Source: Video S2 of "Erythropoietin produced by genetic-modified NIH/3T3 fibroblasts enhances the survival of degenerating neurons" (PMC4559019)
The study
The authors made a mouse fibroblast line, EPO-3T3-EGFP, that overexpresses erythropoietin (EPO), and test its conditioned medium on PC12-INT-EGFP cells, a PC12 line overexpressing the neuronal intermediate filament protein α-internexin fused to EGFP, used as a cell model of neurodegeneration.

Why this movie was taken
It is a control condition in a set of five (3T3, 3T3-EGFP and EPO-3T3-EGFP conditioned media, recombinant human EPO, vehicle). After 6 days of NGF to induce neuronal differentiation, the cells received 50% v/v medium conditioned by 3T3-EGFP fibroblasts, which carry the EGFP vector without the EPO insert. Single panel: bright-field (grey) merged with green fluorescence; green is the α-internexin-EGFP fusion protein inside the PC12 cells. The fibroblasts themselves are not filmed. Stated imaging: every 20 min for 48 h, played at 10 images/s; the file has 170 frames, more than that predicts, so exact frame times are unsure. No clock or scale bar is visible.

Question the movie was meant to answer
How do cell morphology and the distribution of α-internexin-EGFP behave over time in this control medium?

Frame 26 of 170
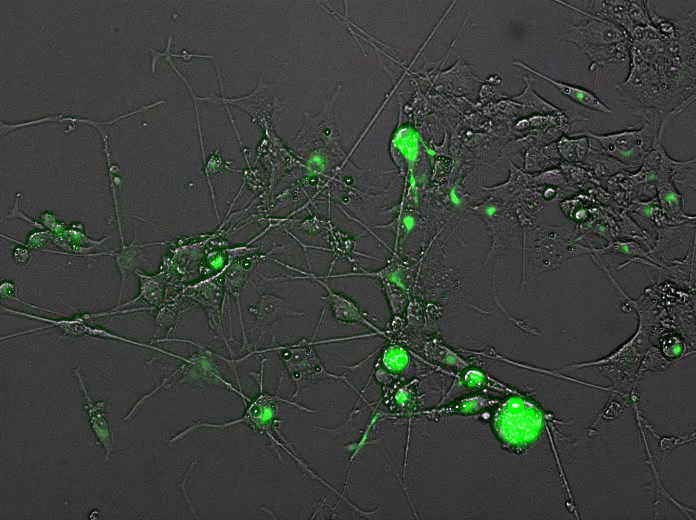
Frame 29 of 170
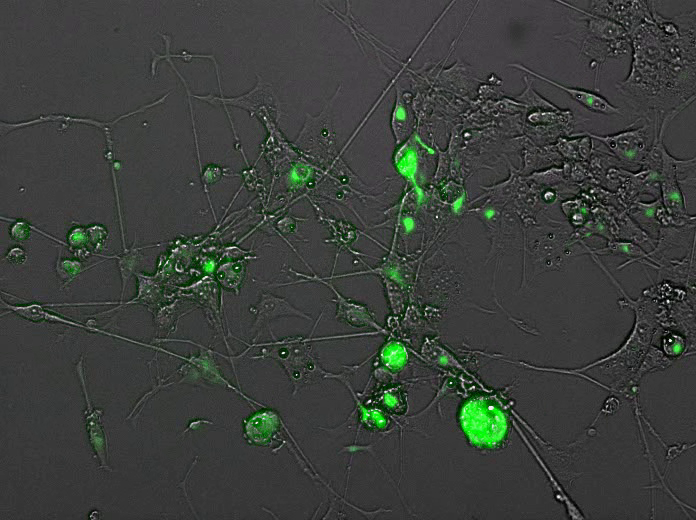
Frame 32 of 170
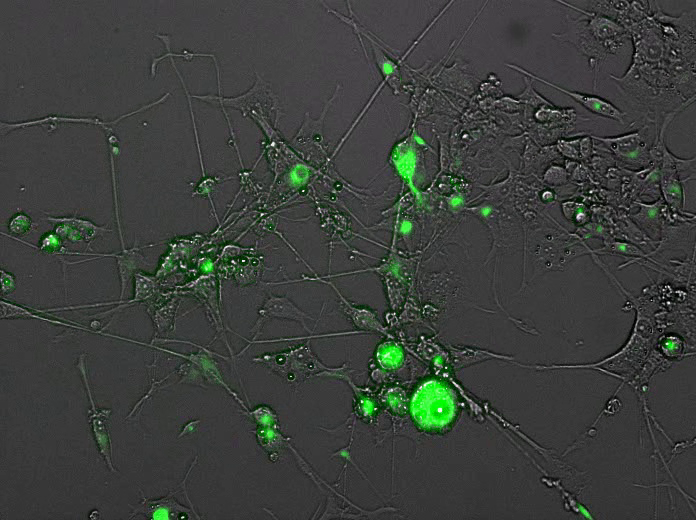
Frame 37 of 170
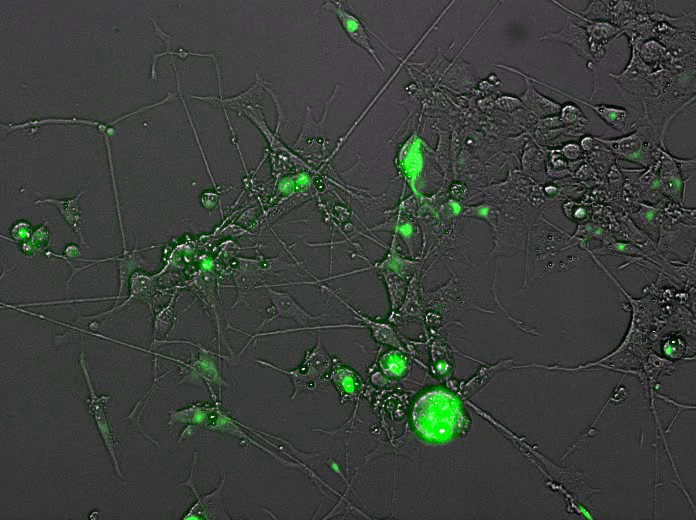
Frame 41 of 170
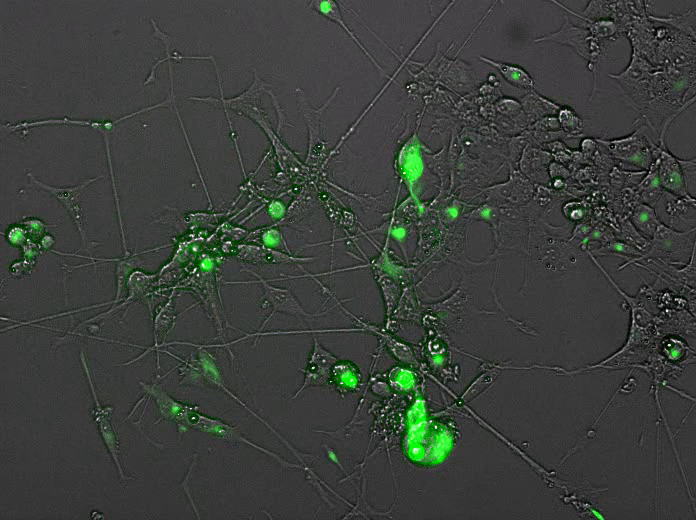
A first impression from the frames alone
A shed, α-internexin-filled fragment keeps its signal and appears to travel on its own. Seen: a small labelled piece is left behind at 29 as the parent cell merges upward. It is visible as a compact bright body at 32-58, becomes spindle-shaped, and moves several of its own lengths away from the parent. Established: severed neurite pieces and anucleate cytoplasts can survive for a time and sometimes crawl, although separated axons often degenerate. Inference: a fragment packed with intermediate filament protein may stay intact and motile for tens of frames. It could instead be towed by a thin neurite or be a small nucleated cell. The notes mention the fragment but do not follow it.

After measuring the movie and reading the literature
The "shed fragment" is probably an advancing neurite tip
A small green body that looked like a piece of cell crawling on its own was already there before the supposed shedding and trails a thin thread as it moves, so it is best read as the growing tip of a nerve-like process, although its cell body was never seen.

Two needed tests could not be made: the trailing thread was not followed to a cell body (0 of 1), and there is no nuclear dye. What follows concerns one body in one movie.

The first reader saw a green piece left behind when a bright process pulled into the central cluster, and proposed that this α-internexin-filled fragment travels alone. The moving body is real; being shed and independent is not supported.

Movement (seen). The body is tracked in 50 of 50 frames, 30-79. It moves 106 px net by frame 58 and 173 px by 79, with a body about 12 px long. Drift is small and no frames repeat. Its signal does not decline, though display scaling prevents quantification. Frame timing is uncertain and there is no scale bar, so I give no real speed.

Origin (seen by eye). The body is already a separate faint patch at frame 19. By 21-23 it is the end of its own grey neurite, which curves right and then down. The bright process crosses it in 22-27 and uncovers it at 28. They touch, so transfer of label cannot be excluded.

Independence. A lamella leads and a thread trails. The thread exceeds background in 24 of 25 sampled frames, but the forward direction does so in 14 of 25, leaving 11 direction-specific frames, three of them marginal; frame 30 fails. An earlier version of the test could not discriminate. Further out, the thread was followed only by eye.

Comparisons. One piece in this movie does look detached at 75-77. It rounds up, keeps a green spot and moves 4 px net over 79-130, then about 20 px by 150. This is a single example. In vehicle, labelled lamella-bearing tips sit on visible neurites, but the one tracked there stayed put, so it supports labelled tips rather than travel.

Explanation (inferred, about 78%): an advancing growth cone, or growth cone plus varicosity, carrying the fusion protein. PC12 neurites are known to end in such hybrids (PMC2629561). A severed tip, a tiny nucleated cell or towing share the rest. The role of filament loading is untested. The loss of the body at frame 80 is unresolved.

Source paper. Passages, supplement text and Figures 3 and 4 do not describe this. The Figure S3 image stays unopened because no calls remain; its legend lists only 0, 24 and 48 h stills. The result is ordinary neurite-tip motility, so interest is low.

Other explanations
Severed distal neurite or detached piece crawling, the thread being a stump or retraction fibre: about 9%. For: soma never seen; the neurite rearranges as the giant cell lets go at 22-24; a detached piece in this movie also keeps its label. Against: long persistent thread by eye, and that one detached piece hardly moves.
Small nucleated cell with a trailing process: about 8%. For: spindle shape with leading and trailing ends. Against: labelled body about 12 x 7 px, much smaller than neighbouring somata, and it begins as a faint patch at a neurite end. Nucleus untested.
Passive towing along other neurites: about 4%. For: it lies along existing neurites at 58-62 and 72-79. Against: in 38-54 it crosses open substrate with its own lamella.
Identity break: about 1%; 50 of 50 frames tracked.

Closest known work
PMC2629561, opened by passages, is the nearest: most PC12 neurites end in a 'varicone', a varicosity joined to a growth cone. Same: cell line and a compact body behind a lamella at a neurite tip. Differs: fixed cells, no α-internexin fusion. Left as new: only a live example carrying this label, which is not a new behaviour.
PMC3428284, abstract opening only: α-internexin-EGFP PC12 cells with abnormal filament accumulation; no tip motility in the opening.
PMC4552846, abstract opening only: anucleate fragments of Dictyostelium and leukocytes bleb after cutting; nearest hit to the first reader's idea, in other cells.
A check showed nothing, in titles and openings, on severed growth cones advancing; that severed tips may survive and move is recalled, not tested here.

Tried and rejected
Ridge-fraction test saturated against its own null (p 0.4-0.97 in every frame) and could not discriminate; replaced by a thin-profile contrast test. In that test frame 30 failed and the forward direction also passed in 14 of 25 frames, so only 11 of 25 are direction-specific. The background came from one lower-left patch, not from around the body. The first tracker lost the body at 46 because its step limit was too small; the rerun with a larger limit was gap-free. The blob list in five movies could not separate shed pieces from somata and was not used as proof; it did show that the tracked vehicle tip was stationary.

